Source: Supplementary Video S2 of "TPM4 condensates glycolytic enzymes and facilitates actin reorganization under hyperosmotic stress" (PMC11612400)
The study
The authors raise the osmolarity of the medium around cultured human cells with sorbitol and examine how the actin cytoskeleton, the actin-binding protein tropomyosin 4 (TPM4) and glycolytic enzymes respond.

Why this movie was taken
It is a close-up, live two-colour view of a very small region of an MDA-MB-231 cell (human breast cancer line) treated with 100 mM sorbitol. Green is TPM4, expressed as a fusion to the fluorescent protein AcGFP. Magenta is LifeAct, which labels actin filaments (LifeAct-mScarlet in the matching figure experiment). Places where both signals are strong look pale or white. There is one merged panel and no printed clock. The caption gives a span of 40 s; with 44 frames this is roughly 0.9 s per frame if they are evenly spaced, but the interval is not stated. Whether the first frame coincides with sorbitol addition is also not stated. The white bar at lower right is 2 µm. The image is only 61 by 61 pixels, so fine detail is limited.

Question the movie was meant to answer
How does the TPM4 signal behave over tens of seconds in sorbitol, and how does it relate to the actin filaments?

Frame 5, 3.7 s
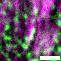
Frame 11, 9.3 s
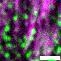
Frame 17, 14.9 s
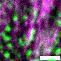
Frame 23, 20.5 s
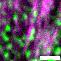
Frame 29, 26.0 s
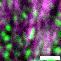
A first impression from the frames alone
TPM4 repeatedly reappears along one oblique line that crosses the actin axis. Seen: the TPM4 body stretches obliquely toward the bundle end at about 1.9 s and trails a thin arm along the same line at 3.7-6.5 s. It becomes a clear oblique streak at about 16.7-21.4 s, fades around 25-27 s, and returns at about 30-33.5 s with a similar though steeper tilt. The streak leans the opposite way to the LifeAct bundles, and no clear LifeAct signal underlies it. Inference: a hidden track (thin filament, microtubule, ER tubule or membrane fold) may guide TPM4 and let it refill. A free droplet should not keep recovering one orientation. Defocus of one tilted cluster is the main alternative.

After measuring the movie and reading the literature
Oblique protein streak never vanishes or returns
The slanted TPM4 streak beside the actin bundle is real, but it does not fade and come back: it is present in all 44 frames while its bundle-side end dims, its far end persists, and it turns and shortens into one spot.

What could not be tested comes first. The movie has no marker for microtubules, ER or membrane, no depth information and no drug control, so neither a hidden track nor any mechanism can be decided. The case is one streak in one movie.

TPM4, an actin-binding protein, forms droplets when cells are shocked with sorbitol. The first reader saw an oblique TPM4 streak beside a bundle that seemed to fade and return on one line. The streak is real: a line filter finds it in 44 of 44 raw frames at 11.6 noise standard deviations or more. The recurrence is not. Where it was said to fade, its response is 14.1 against 14.8 nearby, and an artificial 25% fade inserted there is detected. Brightness along a fixed line does dip slightly at frames 28-30, while the object is turning off that line.

What changes is the object's shape. Early, peaks lie in a row, the last joined to the bundle tip. Over 40 s the bundle-side end falls to almost nothing while the far end persists; the axis turns by about 30 degrees, the centre moves about 0.9 um and the body shortens. The orientation is therefore not kept, and persistence at one spot is matched by about a tenth of the field.

The likeliest reading is a condensate retracting from a bundle tip and rounding. I cannot call it fusion: the summed signal falls, the later lobes are near the resolution limit, the droplet count in this movie does not drop, and none of 23 tracked droplets was seen to merge. Local movement in depth remains open, because several other droplets dim or broaden, although whole-field contrast falls only about 10%. A static anchor is also possible; weak LifeAct lies under the final spot.

In the one other movie, an off-bundle oblique ridge also lasts for about 35 frames and then turns, without vanishing. Its droplet count falls from 30 to 18 while area per droplet grows, consistent with coarsening there.

The paper reports fusion of TPM4 condensates along actin, and Supplementary Fig. S2c prints what appears to be this field with only the central condensate boxed. The nearest outside result is that elongated stress granules relax over time; ER attachment is published for another hyperosmotic condensate. What remains new is a small description of one object, so interest is low.

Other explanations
(1) Hidden track that guides repeated refilling. For: initial collinearity; shift along the long axis; published ER attachment and rare microtubule transport of hyperosmotic DCP1A condensates. Against: no reappearance; the axis turns about 30 deg; orientation persistence at this site (0.95) is only the 88th percentile of the field, and the top tenth of low-actin green pixels reaches 0.96. About 7%. A STATIC anchor without refilling is separate: for, slow rounding and weak LifeAct at the final spot; untested, about 10%.
(2) Local movement in depth. For: one plane; falling sum; three other droplets dim too ((16,19) 176 to 121, (26,16) 162 to 115, (7,27) 212 to 169), and (28,54) broadens (minor sigma 1.4 to 2.2). Against: whole-field fine-scale contrast falls only about 10% (25.9 to 23.2) and the two ends change oppositely. About 18%; cannot be excluded.
(3) Noise or sharpening as sole cause: against, 44/44 frames; only 4 of 84 comparison windows hold as strong a backslash response, so such ridges are uncommon but not unique. About 3%.
(4) Whole-field drift or shear: against, drift of 1 px or less and other droplets turn differently. About 2%.

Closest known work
Nearest: PMC11612400, source paper (passages, Figs 1, 2, 5 and supplement opened): same movie and class of behaviour (TPM4 fusion and wetting); this off-bundle object is not described. PMC9106579 (passages opened): elongated stress granules relax over time and conform to gaps in microtubules; same shape behaviour, different condensate. PMC12262303 (passages opened): hyperosmotic DCP1A condensates attached to ER, about 2% with microtubule-dependent runs; shows an anchor is possible, but is a different protein imaged with markers. PMC13039813 (passages opened): actin networks deform VASP droplets in simulation and in vitro. Abstract only: PMC13308056, PMC7948973. Left as new: only a description of one undescribed TPM4 object that loses its bundle-side end and rounds.

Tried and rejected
Whole-window second-moment angle: scattered 2-175 deg because it mixes streak and bundle arm. Fixed-line brightness: a small apparent dip, confounded by rotation. Exchange between ends: no short-term anticorrelation (r = +0.3). Field-wide coarsening in S2: count does not fall and no tracked merger, so my earlier wording of ordinary coarsening was withdrawn. My earlier statement that other droplets stay sharp was also withdrawn: some dim or broaden. LifeAct line under the early streak: contaminated by the bundle tip.

